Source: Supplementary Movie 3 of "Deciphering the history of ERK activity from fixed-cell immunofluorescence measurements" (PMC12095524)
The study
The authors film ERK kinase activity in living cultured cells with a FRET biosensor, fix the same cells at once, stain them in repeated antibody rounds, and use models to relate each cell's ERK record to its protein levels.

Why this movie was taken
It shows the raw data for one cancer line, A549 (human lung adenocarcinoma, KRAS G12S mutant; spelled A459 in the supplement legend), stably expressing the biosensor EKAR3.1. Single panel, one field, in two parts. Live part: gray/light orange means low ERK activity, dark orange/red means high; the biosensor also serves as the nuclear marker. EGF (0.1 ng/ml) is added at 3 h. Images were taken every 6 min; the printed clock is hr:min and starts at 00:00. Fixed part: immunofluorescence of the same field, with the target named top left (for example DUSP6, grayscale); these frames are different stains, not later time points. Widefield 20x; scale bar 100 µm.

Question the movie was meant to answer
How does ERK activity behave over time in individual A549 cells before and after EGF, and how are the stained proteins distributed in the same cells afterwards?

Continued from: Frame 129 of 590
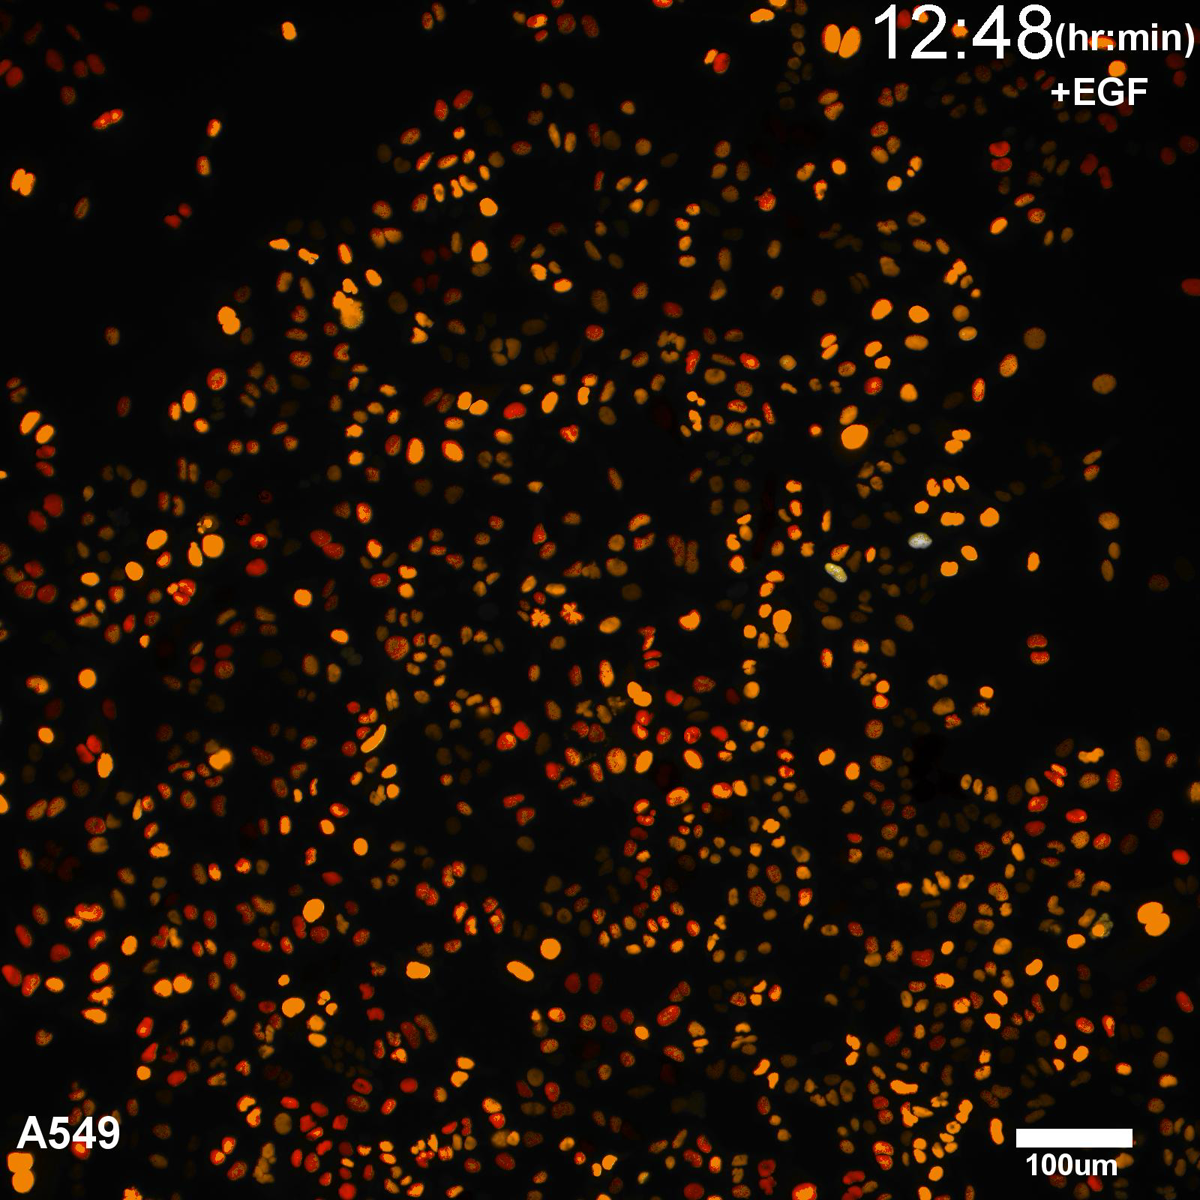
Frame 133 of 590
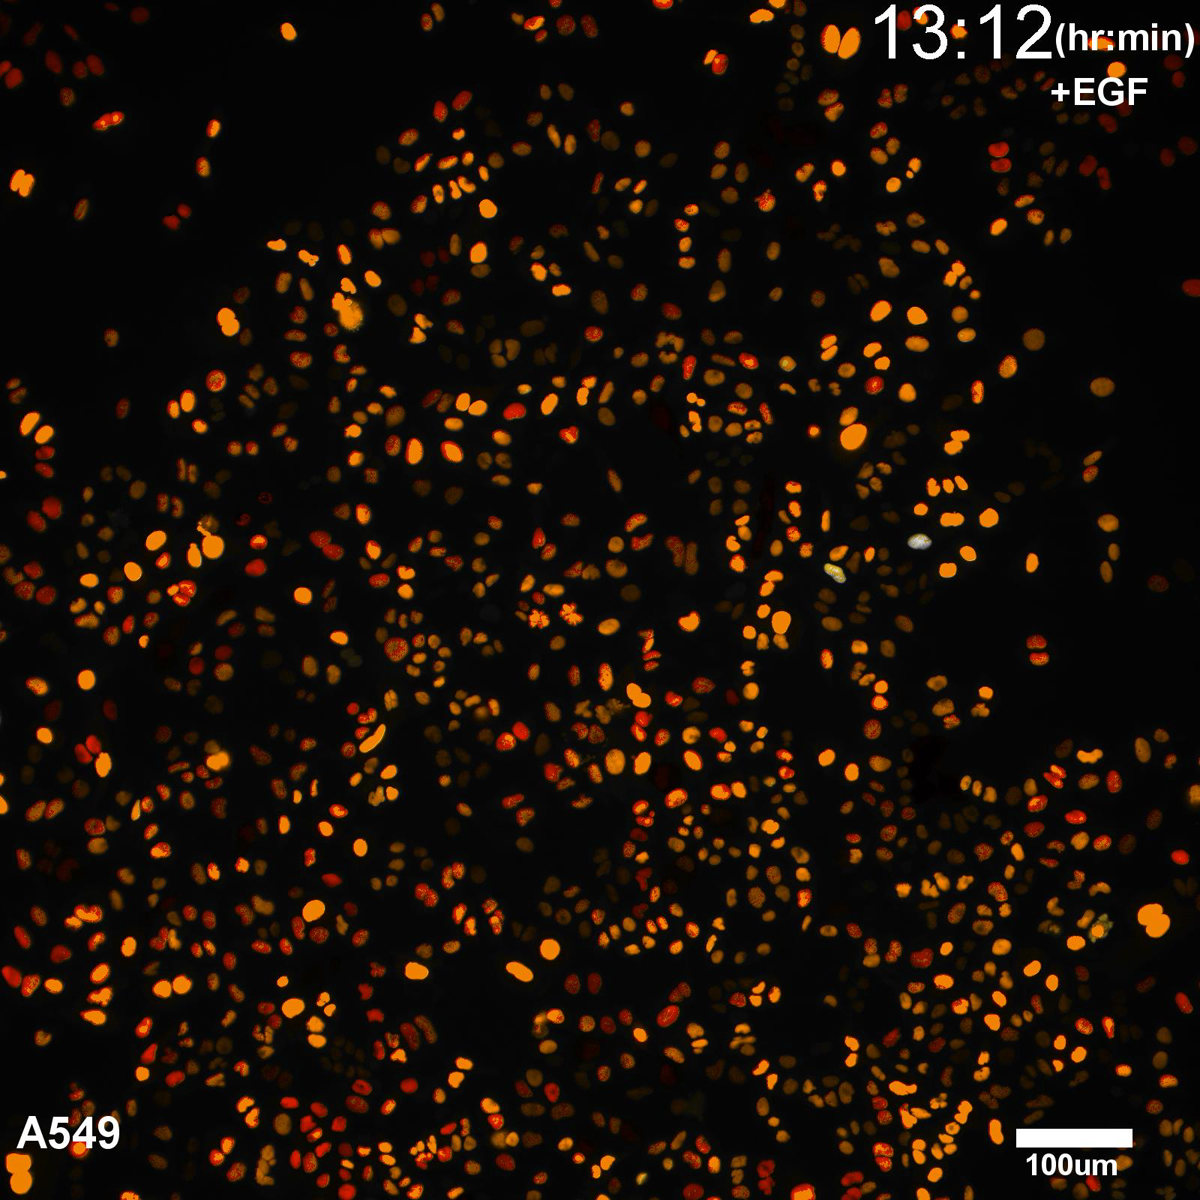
The A549 cells mostly hold their individual ERK states through these 24 min, apart from a small step down. At 13:00 the whole field jumps briefly, as it did when EGF was added, and by 13:12 nearly a third of readable cells sit slightly lower, with the high share falling from about 35% to 31%. Companion cell lines on the same plate jump at the same time without a common ERK change, so the plate was probably handled; a brief disturbance of temperature or medium is a likelier cause than a new signal. The pair beside the open gap and many high cells toward the bottom and centre stay high, while low neighbours stay low. Pulses lasting only 10 to 20 min are therefore uncommon here, which fits a kinase and phosphatase balance that shifts slowly in each cell. It cannot show whether receptor, DUSP or mutant KRAS differences set that balance.

Two neighbouring cells near the centre keep flower-shaped, multilobed nuclei with the reporter still concentrated inside. Mitotic envelope breakdown would normally disperse a nuclear sensor, and apoptotic nuclei would probably fragment further, so these are more likely misshapen interphase nuclei, perhaps from a faulty earlier division. The pale cells remain at the low extreme, with no consistent drift.

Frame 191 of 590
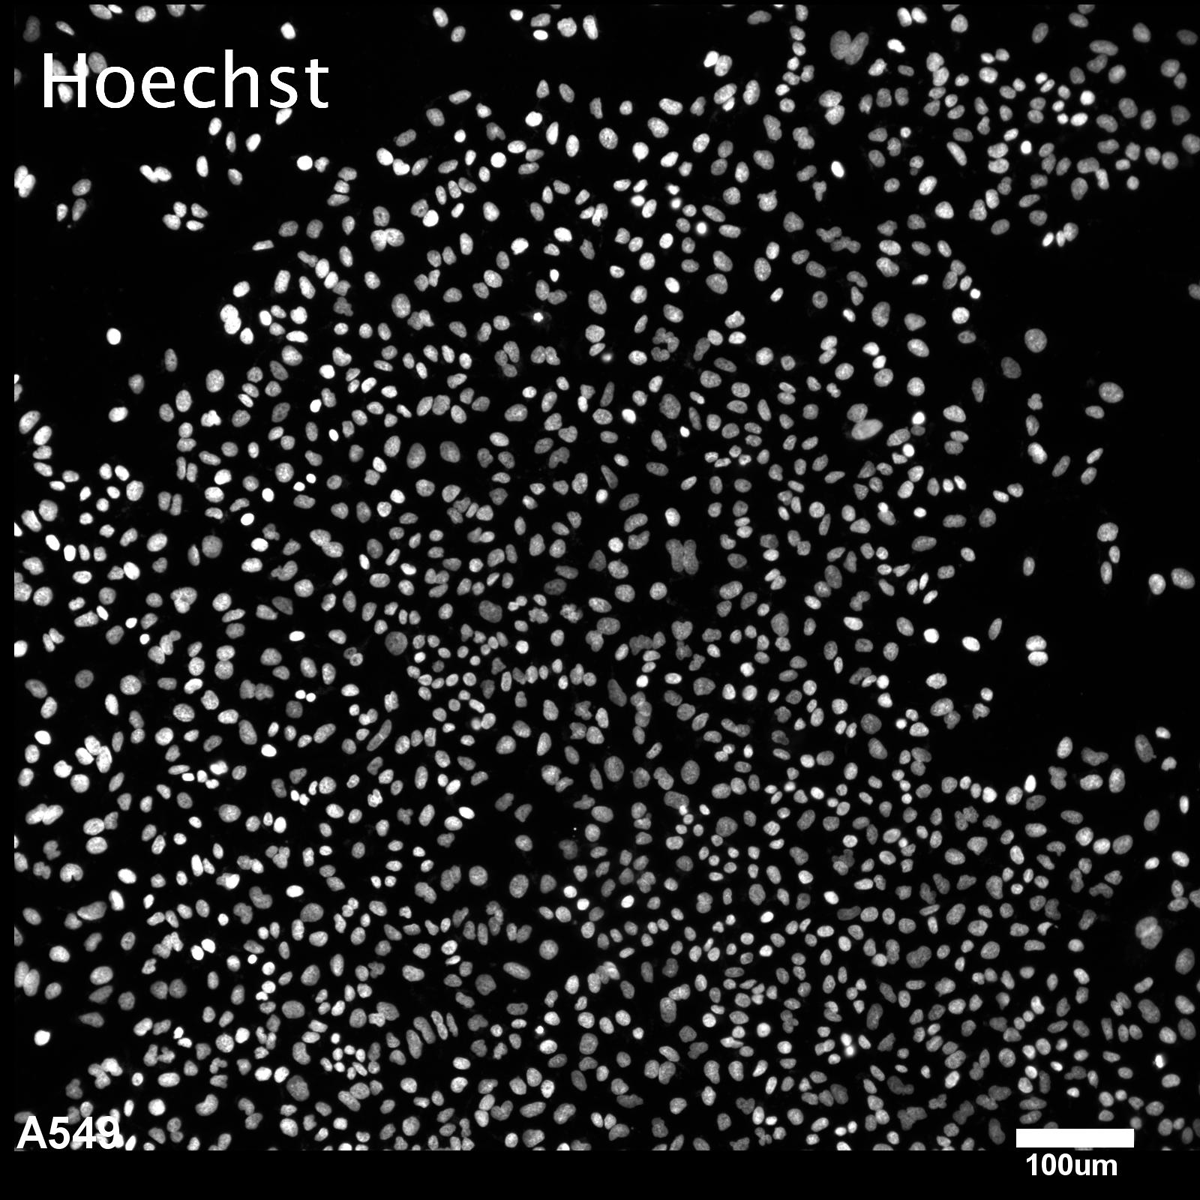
The A549 cells keep a mosaic of ERK states to the end of the live record, almost sixteen hours after EGF, but it wanes slowly. The high share falls from about a third at 12:48 to a quarter at 18:00; four times as many cells drop clearly as rise, with no second shared burst. The pair beside the open gap weakens in the last two hours but remains above its pre-EGF level. Durable cell-specific balances therefore coexist with continued slow adaptation, perhaps as the last ligand is used up.

The cells are now fixed, and Hoechst, which binds DNA, marks every nucleus whatever its ERK state. About two in five nuclei had no detectable EKAR3.1, so much of the apparent sparseness reflected missing sensor, not missing cells. The high pair is still present, so its ERK history can be matched to later protein stains. Some large, sensor-bright cells have large or lobed nuclei, possibly polyploid. The diffuse upper-left body left by the earlier cell death has no matching nucleus and was probably washed away. The two flower-shaped nuclei are recognisable near the centre, their lobes now outlined by DNA itself, which confirms that the nuclei, and not only the sensor, are misshapen.

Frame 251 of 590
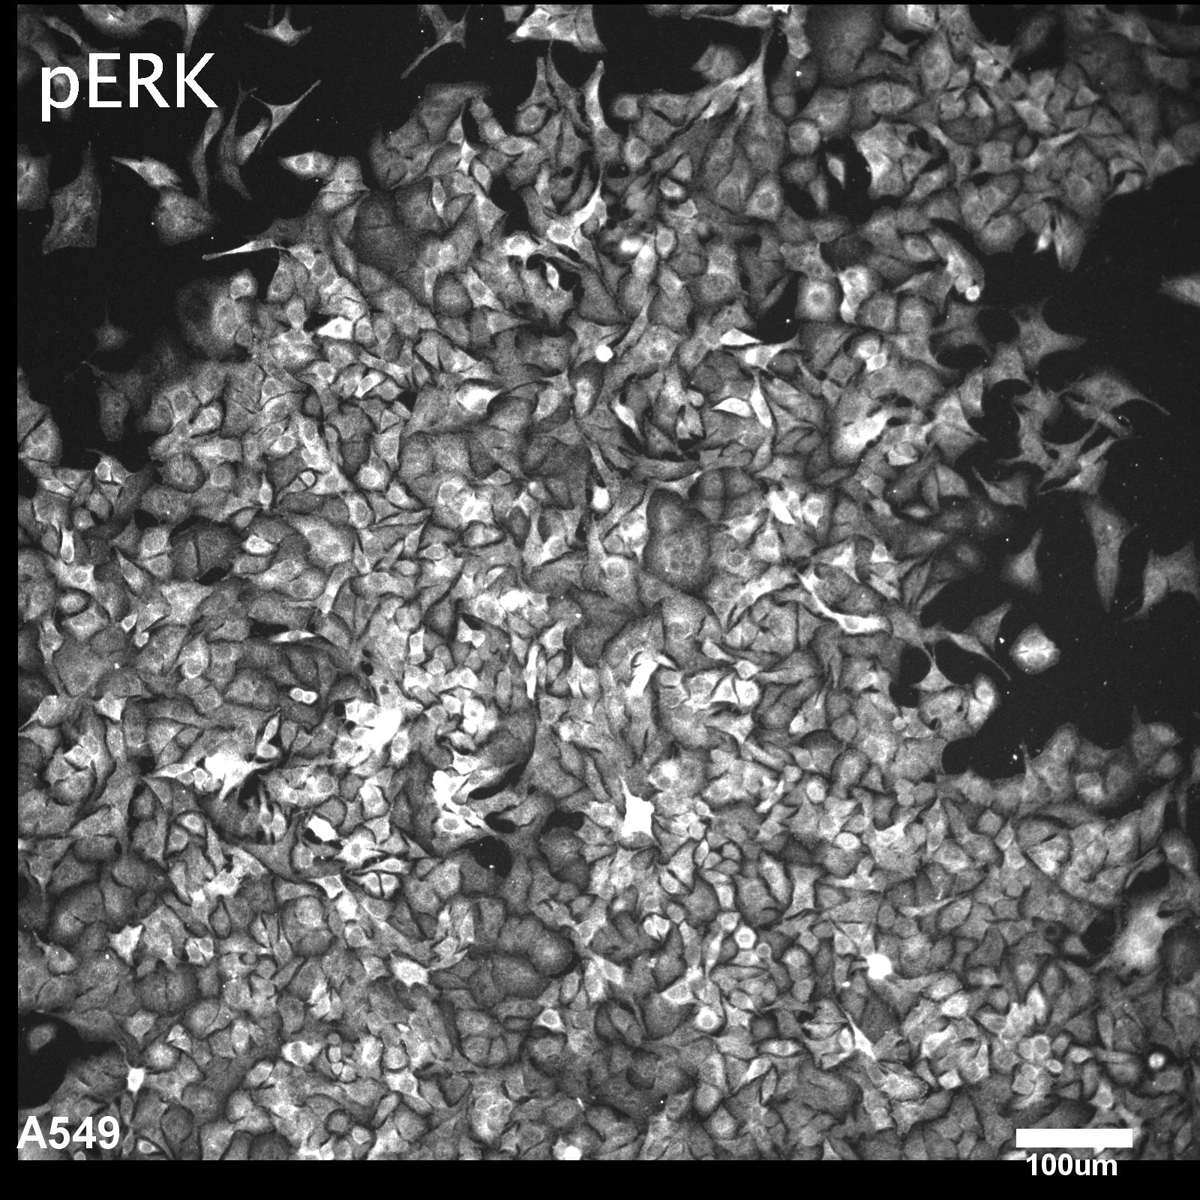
The fixed A549 cells show how far endpoint proteins keep ERK's record; these are successive stains of one endpoint, not later events. Egr-1 is strong in a scattered minority of nuclei and faint in most. In other cells this short-lived immediate-early protein follows recent ERK activity. Here, among matched cells, 44% of the brightest tenth were ERK-high at the end, against 18% of the dimmer half, but they had not risen lately, so Egr-1 marks current output rather than a fresh rise. Fra-1 is nuclear in far more cells, at graded levels. ERK induces and stabilises it, but its level follows both final and average ERK only weakly (rank correlations 0.18 and 0.15). The pair beside the open gap is in the upper part of the range for both stains, without joining the few saturated Egr-1 cells.

Phospho-ERK, the activated kinase itself, fills cell bodies unevenly and agrees modestly with the final sensor reading (0.23). Compact or elongated cells often look brighter than broad, flat ones, because widefield signal rises with thickness, and this hides part of the agreement. The large lobed nucleus near the centre lies in a broad cell area, but Egr-1 fills one half and barely the other, so it is probably two abutting nuclei, perhaps of two cells, rather than one polyploid nucleus.

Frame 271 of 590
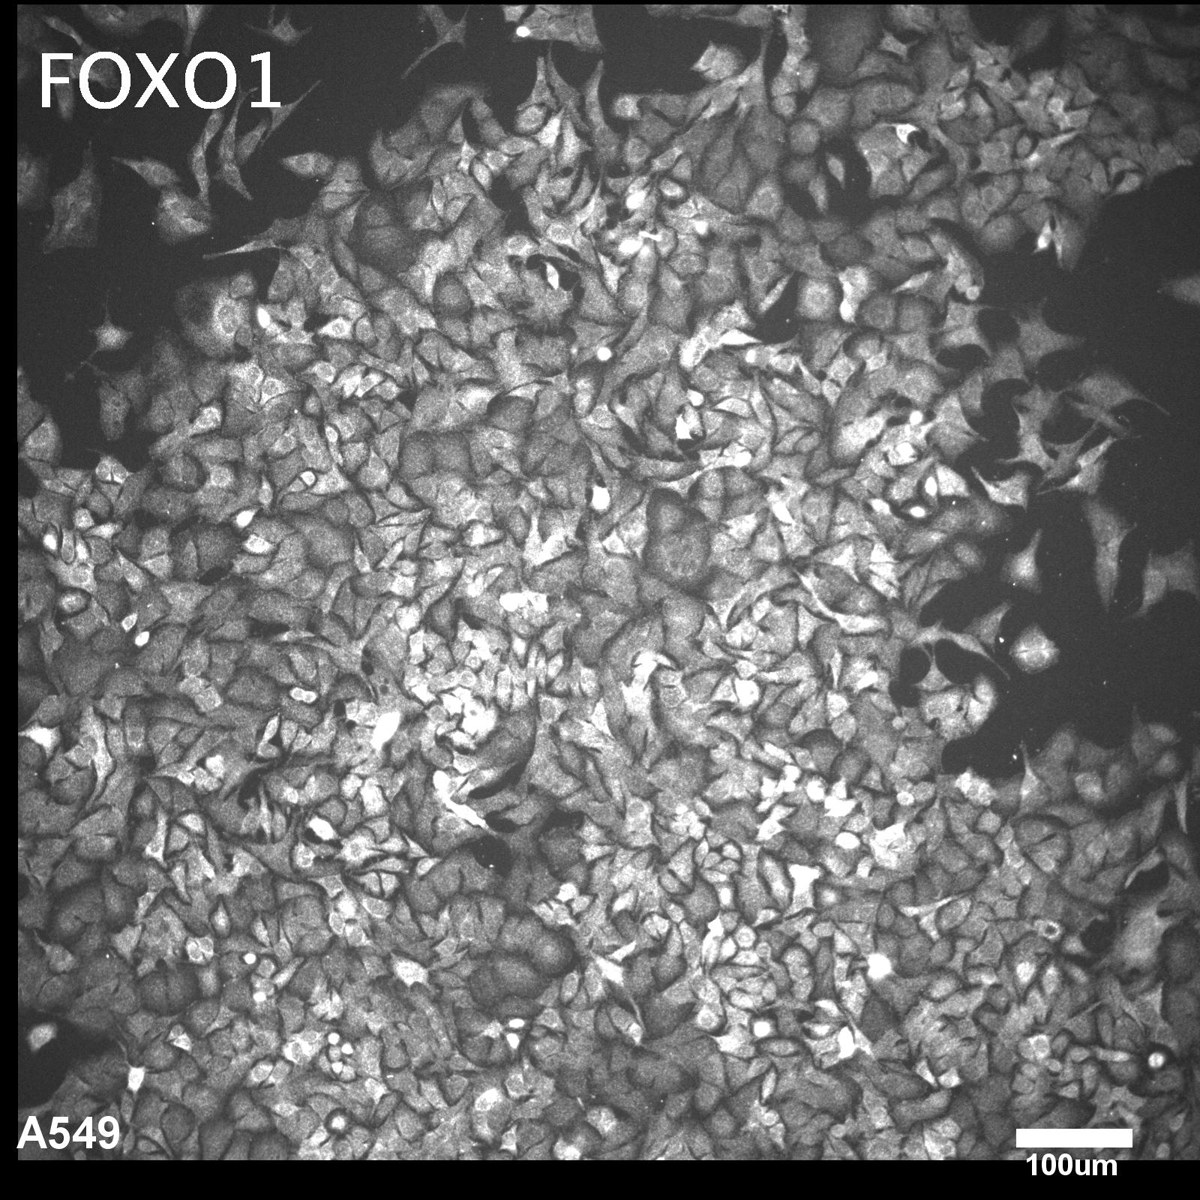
FOXO1 is spread through the cell bodies of these fixed A549 cells, and few show a nucleus standing clearly above its cytoplasm. AKT, acting downstream of PI3K, phosphorylates FOXO1, and 14-3-3 proteins then hold it outside the nucleus; when AKT falls, FOXO1 returns to the nucleus and drives arrest and stress genes. The lack of strong nuclear accumulation suggests that moderate AKT activity keeps FOXO1 shuttling, possibly with help from mutant KRAS, which can activate PI3K. Cytoplasm above and below each nucleus blurs this readout in widefield, and the raised background leaves room for nonspecific staining.

FOXO1 and phospho-ERK rank the cells much alike (correlation 0.73), mainly because compact, rounded cells are bright for both, so thickness or antibody trapping probably dominates the variation. The two stains still part where biology should separate them: phospho-ERK rises modestly with each cell's final ERK reading, while FOXO1 falls slightly. Some of the brightest phospho-ERK cells below the centre are likewise unremarkable for FOXO1. Total FOXO1 therefore does not simply follow ERK state.

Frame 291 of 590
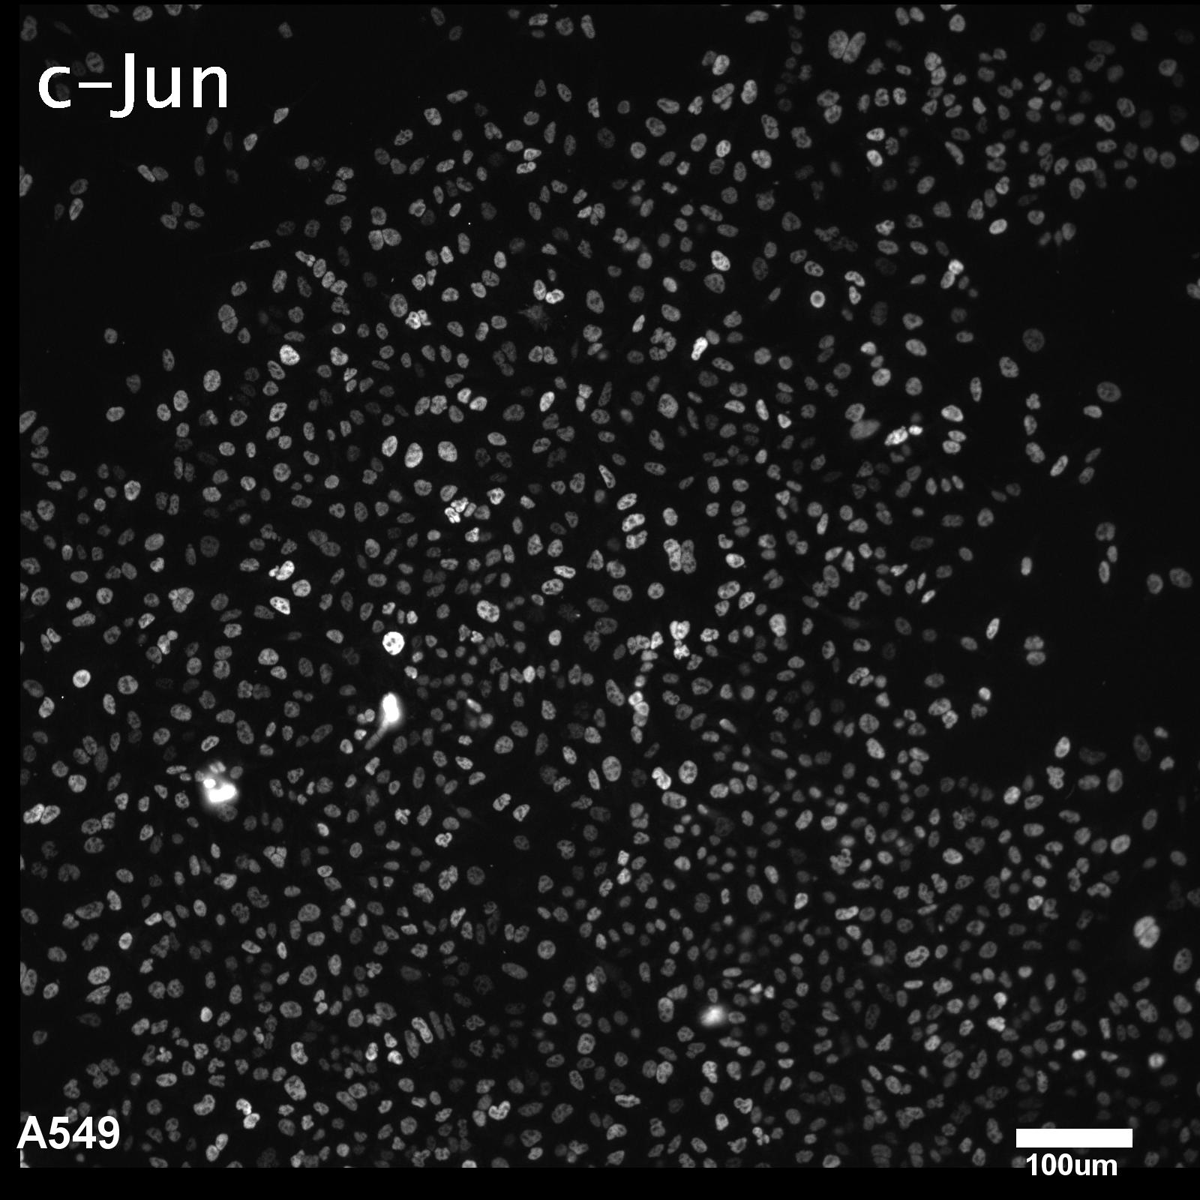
Nearly every fixed A549 cell holds c-Jun in its nucleus at graded levels, a much broader pattern than the scattered strong Egr-1. The signal spares dark patches, probably nucleoli, and cytoplasm is almost empty, as expected for a transcription factor. In other cells c-Jun pairs with Fra-1 to form AP-1 and helps activate its own gene. Here the two proteins vary together closely from cell to cell (rank correlation 0.79), as partners under common control would, while c-Jun follows Egr-1 (0.21) and the final ERK reading (0.21) only weakly. ERK can raise c-Jun, but so can JNK and stress or adhesion signals, which may sustain it where ERK has adapted, and this stain does not show whether it is phosphorylated and active.

One left-centre nucleus is sharply defined and very bright, so probably c-Jun-rich. The few blurred, saturated bodies are more likely dying cells or debris trapping antibody. The large central lobed structure shows two abutting halves of unequal brightness, strengthening the two-nuclei reading. The flower-shaped pair is among the dimmest for both c-Jun and Fra-1, although several other lobed nuclei are not, so these two cells share a low AP-1 state that nuclear shape alone does not explain.

